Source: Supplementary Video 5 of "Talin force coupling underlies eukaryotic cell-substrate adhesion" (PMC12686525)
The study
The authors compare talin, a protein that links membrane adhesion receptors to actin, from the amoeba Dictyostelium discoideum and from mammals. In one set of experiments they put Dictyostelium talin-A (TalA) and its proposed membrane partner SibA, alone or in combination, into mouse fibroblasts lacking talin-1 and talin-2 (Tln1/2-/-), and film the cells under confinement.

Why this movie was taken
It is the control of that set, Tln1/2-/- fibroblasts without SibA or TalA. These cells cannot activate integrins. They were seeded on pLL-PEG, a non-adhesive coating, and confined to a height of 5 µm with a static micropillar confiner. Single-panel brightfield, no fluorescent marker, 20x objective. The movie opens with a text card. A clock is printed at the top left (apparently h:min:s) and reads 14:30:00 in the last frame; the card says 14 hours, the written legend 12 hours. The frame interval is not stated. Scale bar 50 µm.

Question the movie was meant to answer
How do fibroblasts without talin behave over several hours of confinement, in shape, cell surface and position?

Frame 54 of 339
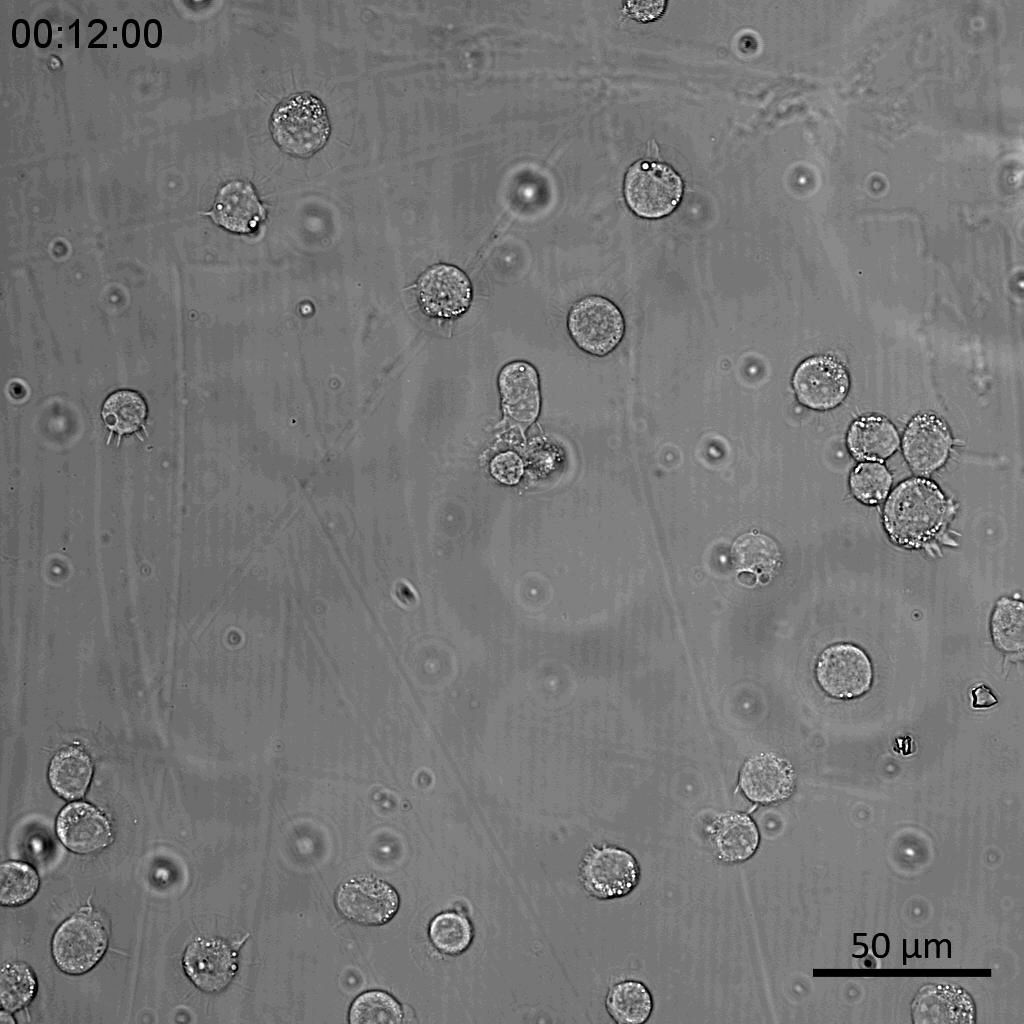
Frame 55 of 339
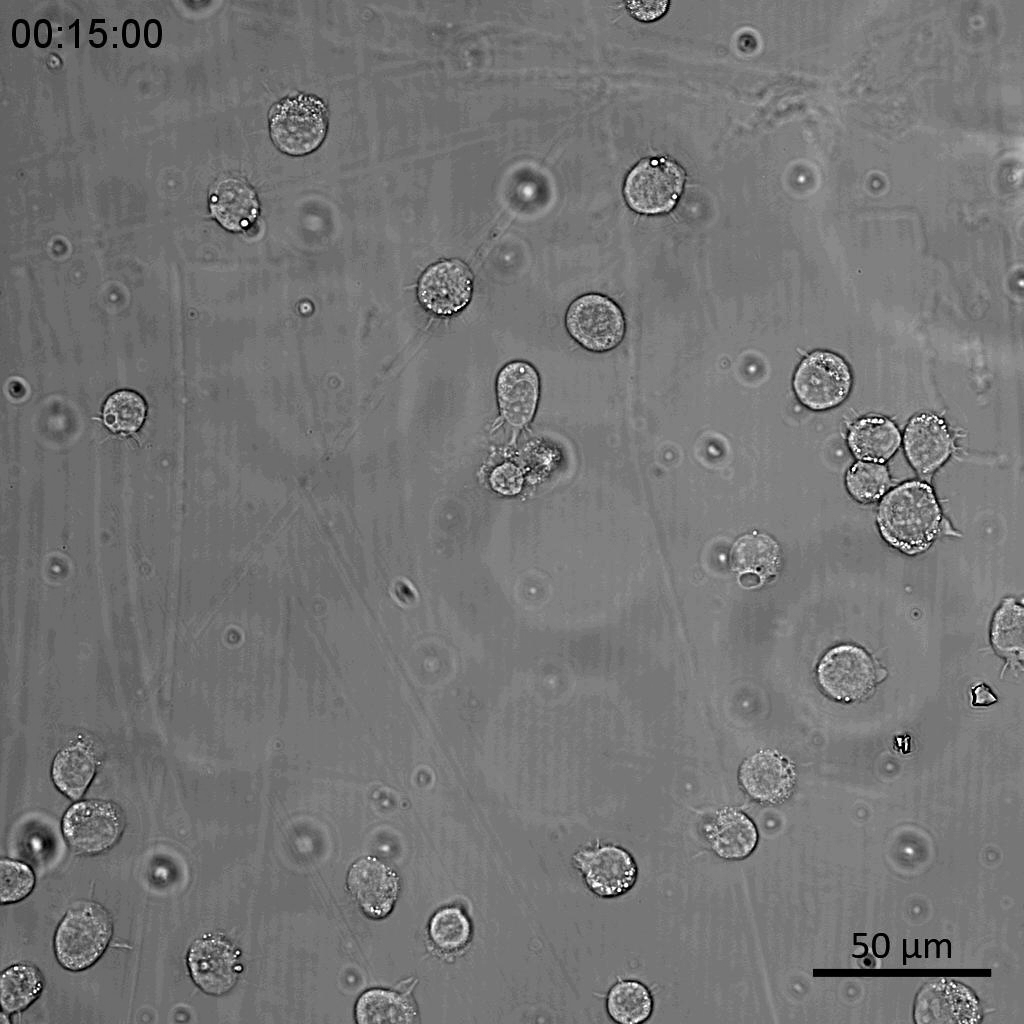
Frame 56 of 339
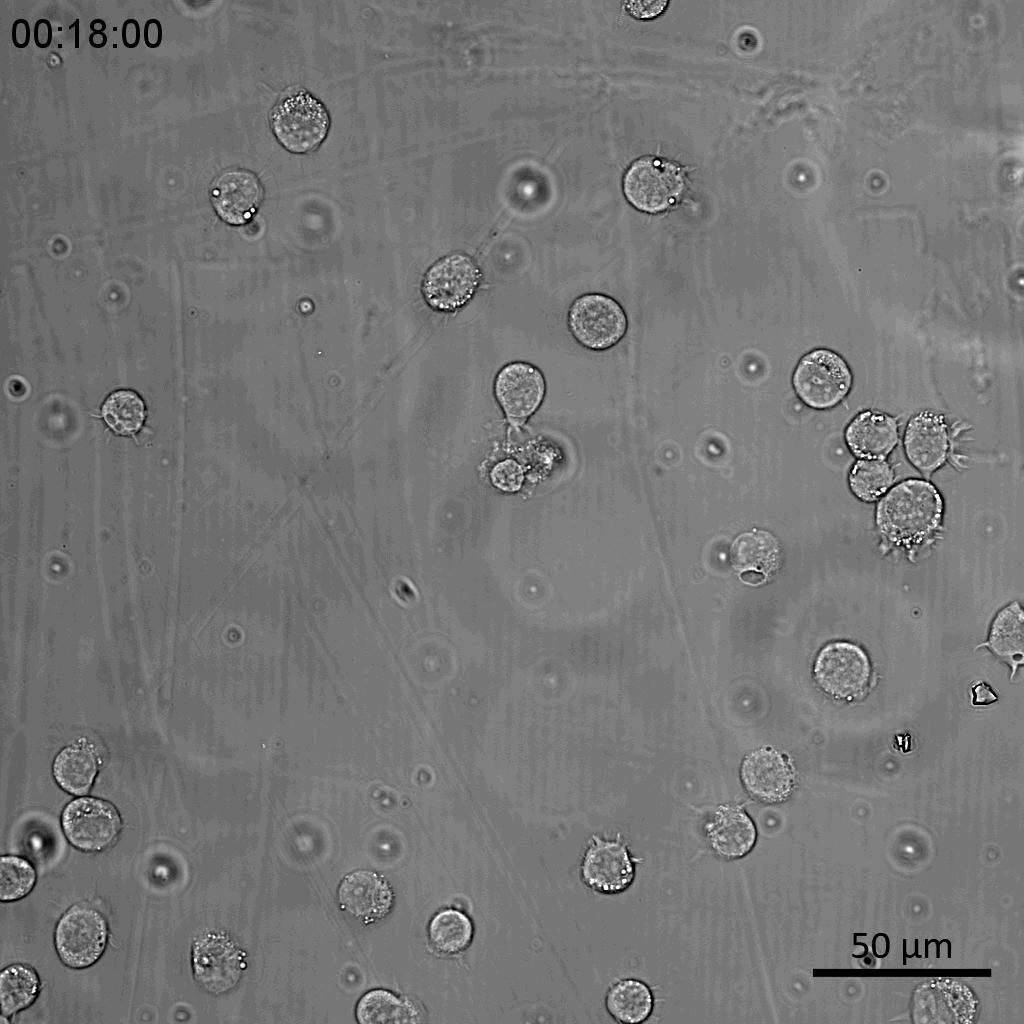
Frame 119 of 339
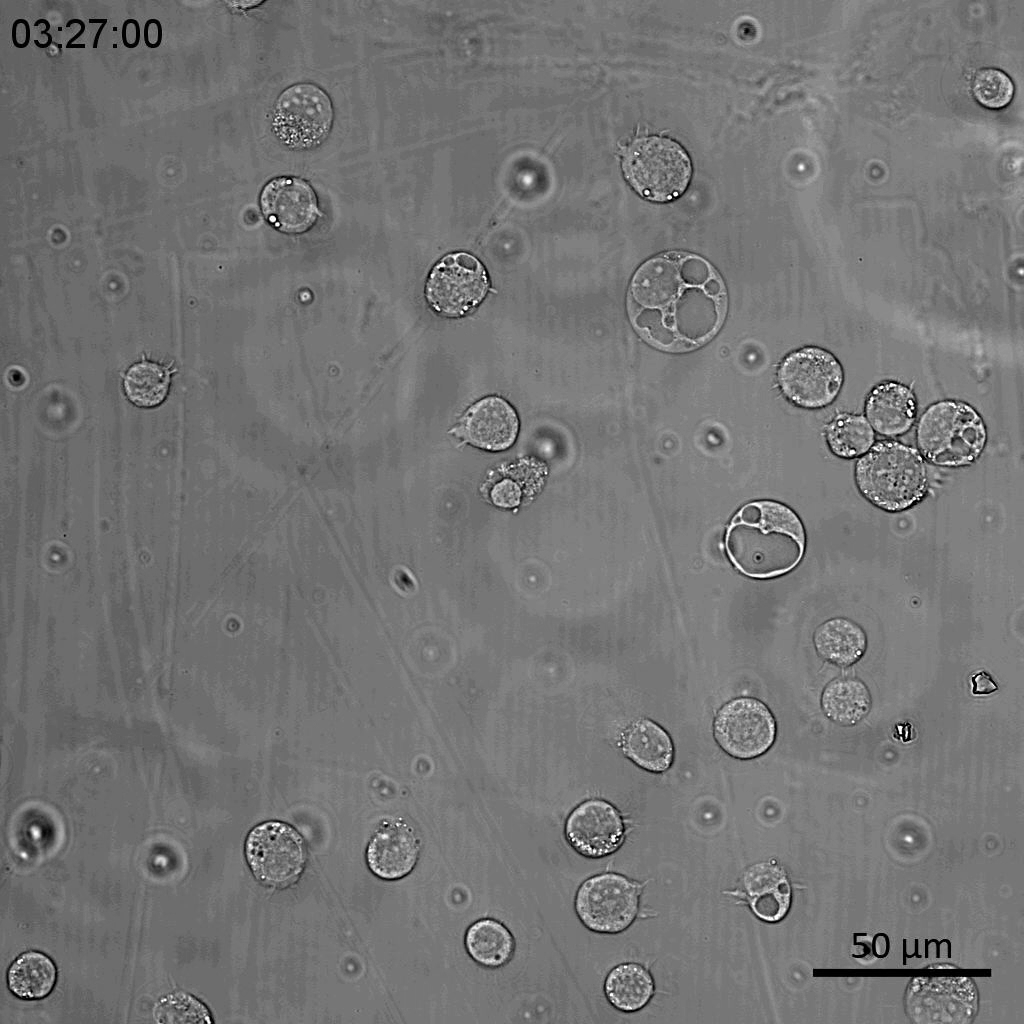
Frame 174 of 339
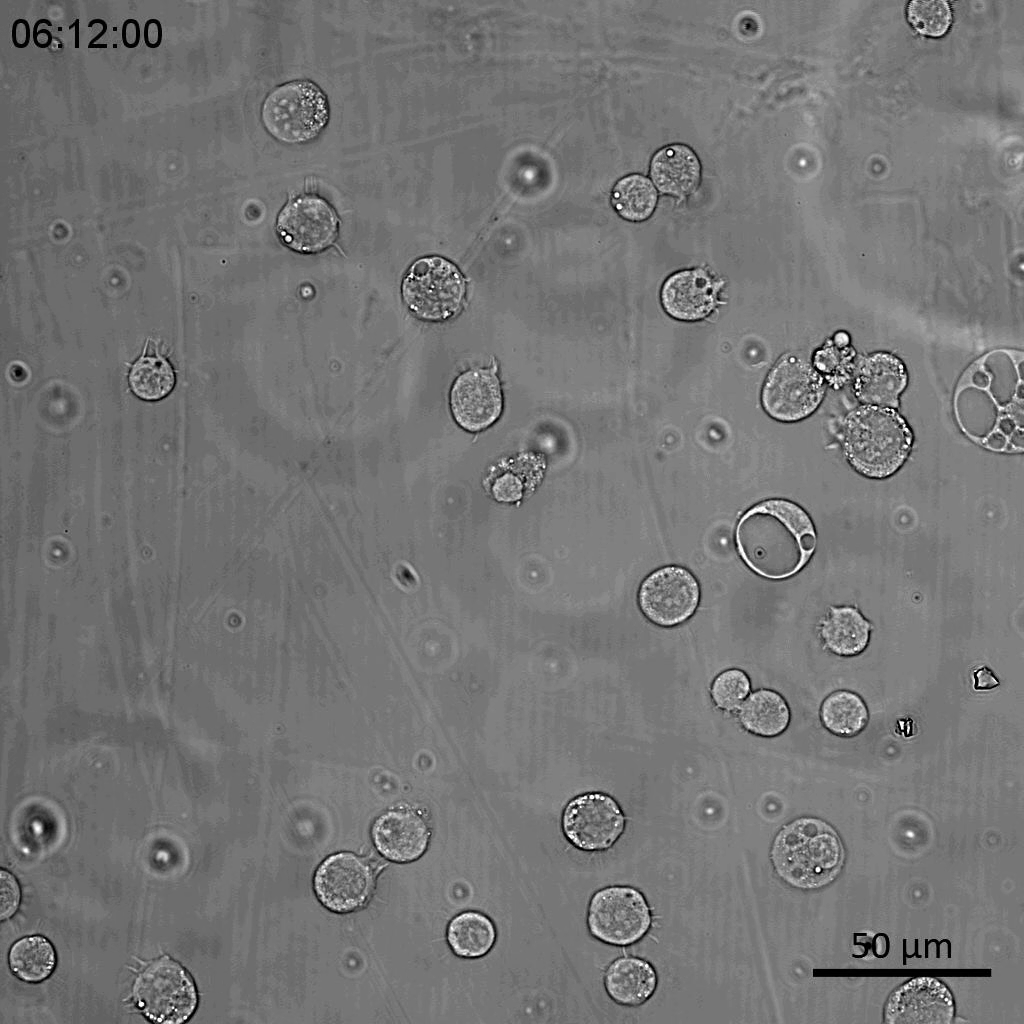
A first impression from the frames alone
Vacuolated cells pass through a swollen, low-contrast 'ghost' state, and some come back from it. The frames show more than vacuole filling. At frame 107 the upper cell has a sharp dark rim and crisp vacuoles. By frames 116-136 it is about 28-29 µm wide with a thin, faint rim, pale cytoplasm and a visible probable nucleus. By frame 145 it is sharp-edged again and by frame 155 it is about 16 µm wide. It then lives for hours and grows spikes. The bottom cell goes pale and swollen, then shrinks and dies. The edge cell is pale to about frame 242 and sharp-edged from frame 252. Swelling with loss of contrast usually suggests oncosis and failing volume control, so recovery is unexpected. Inference: the cells lose and regain volume or cortical control, by transient membrane leak and repair, ion-channel activity, or a change in cell height between the walls. The background predicts none of these.

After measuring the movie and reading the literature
Swollen, see-through cells shrink and sharpen again
In one film of squeezed mouse cells lacking talin, three of four cells with giant watery vacuoles swelled or paled until their outline nearly vanished and then became sharp-edged again, but both that could be followed to the end later died by blebbing, and the cause was not tested.

Fibroblasts without talin, squeezed to a nominal 5 um on a non-adhesive coating, mostly stay round and bleb. In this one movie four cells with giant watery vacuoles were examined. Three turned pale, with an outline that almost vanished, and all three became sharp-edged again; the fourth stayed sharp for hours in the frames viewed. The cause could not be tested: there is no dye, dry-mass, volume or height signal.

The upper cell widens from about 21-24 to 29 um while its rim step falls from 103 to 38, then shrinks to 15 um as the rim returns to 89. The bottom cell goes from 27 to 15 um with the same reversal. Two neighbours and one static spot do not share the change, so it is not a common focus shift. The edge cell, too cut off to measure, sharpens within about 15 minutes through a clear bulge and an extruded bleb. Recovery is not lasting rescue: the upper cell blebs to death after about 4.2 hours of active life, missed by the first reader, and the bottom cell soon after shrinking. Deaths among other cells were not counted.

The bottom cell loses two large vacuoles, each within 3 minutes. With the first (144 um2) the cell shrinks by 94 um2, so much of that fluid probably left. For the second (76 um2) the measurements disagree: one method gives a 57 um2 fall that rebounds, the other no change. Release into the cytosol is possible but ambiguous.

My best reading is swelling with dilution of the cytosol, then water loss, at about 0.45. Several measurements go against it. The bottom cell's nucleus gets slightly smaller, 72 to 60-64 um2, when dilution should enlarge it. Paling starts before vacuoles burst in both measured cells. A cell in the SibA+TalA movie was pale for hours and sharpened in minutes without giant vacuoles or a clear fall in outline. A local height change or a resealed membrane leak therefore remains open. The full sequence was seen in 0 of 2 other movies opened.

The paper describes blebbing and migration only. The nearest opened work is reversible giant vacuoles in detached cells, then vacuole rupture and exocytosis in acinar cells, and volume regulation with vacuoles. What is left as new is the reversible pale phase without re-adhesion, in three cells: a new case of a known kind.

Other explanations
1. Local change of height or contact between the walls (flattening), about 0.3. For: gives larger area and weaker rim together; explains paling before vacuole loss, and the Video 7 cell. Against: nominal 5 um ceiling, unchanged neighbours; but height was not measured.
2. Transient plasma-membrane leak with resealing, about 0.2. For: pale swelling, clear crescent f122-123, bulge and bleb before the edge cell sharpens. Against: graded onset, organelles kept, dense cytoplasm regained. No dye, so not excluded.
3. Shared focus or display change, about 0.03. Against: two neighbours and one static spot stable; nucleus and vacuole edges crisp inside the pale cell.
4. Plain oncosis, about 0.02 for the upper cell: it shrank, grew spikes and lasted about 4 h. The two huge-bleb cells of Videos 6 and 7 show swelling that does not recover.

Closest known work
Nearest: PMC11542918 (opened, passages; eLife 2024): detached MCF-10A cells with disrupted actin form a giant vacuole by a macropinocytosis-like process; reversible on re-adhesion by gradual break-up. Same: adhesion-deprived cells, giant vacuoles, reversible. Differs: reversal here occurs without adhesion, within about 70 min, through a pale swollen phase not found in the passages read.
PMC6023832 (opened, passages; Chvanov 2018): giant endocytic vacuoles in acinar cells rupture into the cytosol or fuse with the plasma membrane. Same: candidate fates of vacuoles. Differs: cell type, inducers; no whole-cell paling in the passages read.
PMC11599563 (opened, passages): vacuoles after recovery from hypotonic swelling, LRRC8A needed, also in 3T3 cells. Differs: order reversed, hypotonic medium.
PMC8261248 (opened, passages): methuosis and volume review; swelling ends in rupture.
PMC4329815 (abstract only): methuosis review.
Left as new: a reversible pale swollen phase in vacuolated talin-null fibroblasts under a ceiling, 3 cells in one movie.

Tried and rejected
Texture-threshold segmentation failed on the upper and edge cells and oversized the bottom one; discarded. The polar trace snaps to the nucleus at f126 and f170 and merged the edge cell with its neighbour; circle fits are used for swelling, but they scatter by 5-10% or more and disagree with the polar trace at f107 and f158-160. Shared focus change and drift: tested, rejected. The reader's picture of the upper cell living on: narrowed, it dies at about 09:00. 'All vacuolated cells go pale': rejected, 3 of 4. My first reading that vacuole 2 certainly emptied into the cytosol: withdrawn as ambiguous. Not done: counts of vacuolation and death in all cells; Videos 1-4 not opened (other experiments).

